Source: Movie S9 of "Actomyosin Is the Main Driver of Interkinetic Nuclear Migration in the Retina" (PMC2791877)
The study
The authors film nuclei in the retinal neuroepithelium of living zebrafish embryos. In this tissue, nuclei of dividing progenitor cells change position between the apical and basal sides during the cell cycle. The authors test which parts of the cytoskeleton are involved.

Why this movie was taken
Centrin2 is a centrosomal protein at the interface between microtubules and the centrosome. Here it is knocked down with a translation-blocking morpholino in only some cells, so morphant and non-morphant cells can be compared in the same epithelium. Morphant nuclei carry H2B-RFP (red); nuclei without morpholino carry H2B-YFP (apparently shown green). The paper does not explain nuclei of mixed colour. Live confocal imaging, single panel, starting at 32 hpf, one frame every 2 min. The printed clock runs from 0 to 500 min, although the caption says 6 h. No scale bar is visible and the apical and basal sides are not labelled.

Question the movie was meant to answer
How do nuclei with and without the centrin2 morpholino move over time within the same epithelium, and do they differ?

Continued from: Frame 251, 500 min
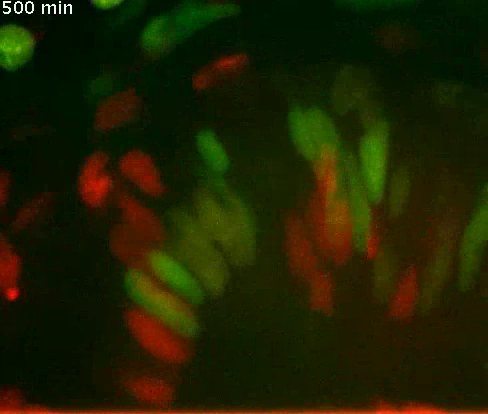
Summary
Retinal progenitors are slender cells whose nuclei share a crowded, single-layered epithelium. From other work, nuclei wander through interphase, move apically in G2 and divide at the apical surface. Here the fan's convex rim is probably apical, since divisions cluster there. For most of the movie, nuclei with and without the centrin2 morpholino drift slowly, mainly basally, some passing their neighbours. A morphant nucleus at the fan's edge advances apically by about half its length (142–182 min), condenses by 196 min and separates its chromosomes at 210 min. Beside it, a non-morphant condenses by 188 min and moves nearer the rim while in mitosis (188–202 min). Other non-morphants withdraw their basal ends and divide (218–240 and 444–476 min), and another morphant does likewise (444–476 min). Two mixed-label neighbours segregate at 318 and 326–328 min. At the fan's edge, further morphant mitoses at 260–312 min overlap, probably two cells in succession. Beyond the rim, morphant cells in probably overlying tissue divide at about 110 and 396 min.

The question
The movie answers the question partly. I saw no gross difference: nuclei of both labels drift and slide basally (42–76, 138–202 min), approach the rim and divide. The best morphant case is the nucleus that moves apically at 142–182 min and then divides; its early outline overlaps a neighbour. A second candidate (286–300 min) fades unconfirmed. Centrin2 knockdown therefore does not arrest apical movement or division here, consistent with another movie of this study in which a morphant nucleus travels to the convex rim and divides. Equal G2 speed is unproven, because no label gives a long, unobstructed run. Overlap, focus changes, tissue drift and unknown knockdown strength limit the comparison; the jump at 324 min is not migration.

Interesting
Neighbouring nuclei move in opposite directions: a morphant advances apically as its slender morphant neighbour slides basally (142–184 min), and an H2B-YFP nucleus passes a morphant that holds its depth (380–396 min). Crowding may displace nuclei passively. I am moderately sure of the movement, not of its cause. Tracking in 3D with membrane labels, plus inert beads or locally blocked division, would test it.

An H2B-RFP speck moves basally and apically, with jumps (44–202, 396–424 min). It could be chromatin debris carried inside a cell, perhaps after engulfment. Confidence is low, because it may be several fragments. Membrane, lysosome and microtubule markers with fast 3D imaging would tell.

Mitosis keeps a similar pace with and without the morpholino: grainy chromatin becomes separated sets in about 14 min in two morphants in the fan (196–210, 462–476 min) and about 14–18 min in clear non-morphant or mixed-label cells (102–116, 300–318, 312–326 min). In the same tissue, knockdown of other centrosomal proteins lengthens mitosis, with a control example of about 30 min from rounding to decondensation (PMC3814721). Plates also appear to turn between edge-on and face-on before anaphase (96–108, 264–276 min), perhaps a rocking spindle. Confidence is moderate for timing and low for rocking. Timing many divisions in 3D with spindle and centrosome markers, with rescue by morpholino-resistant centrin2, would test it.

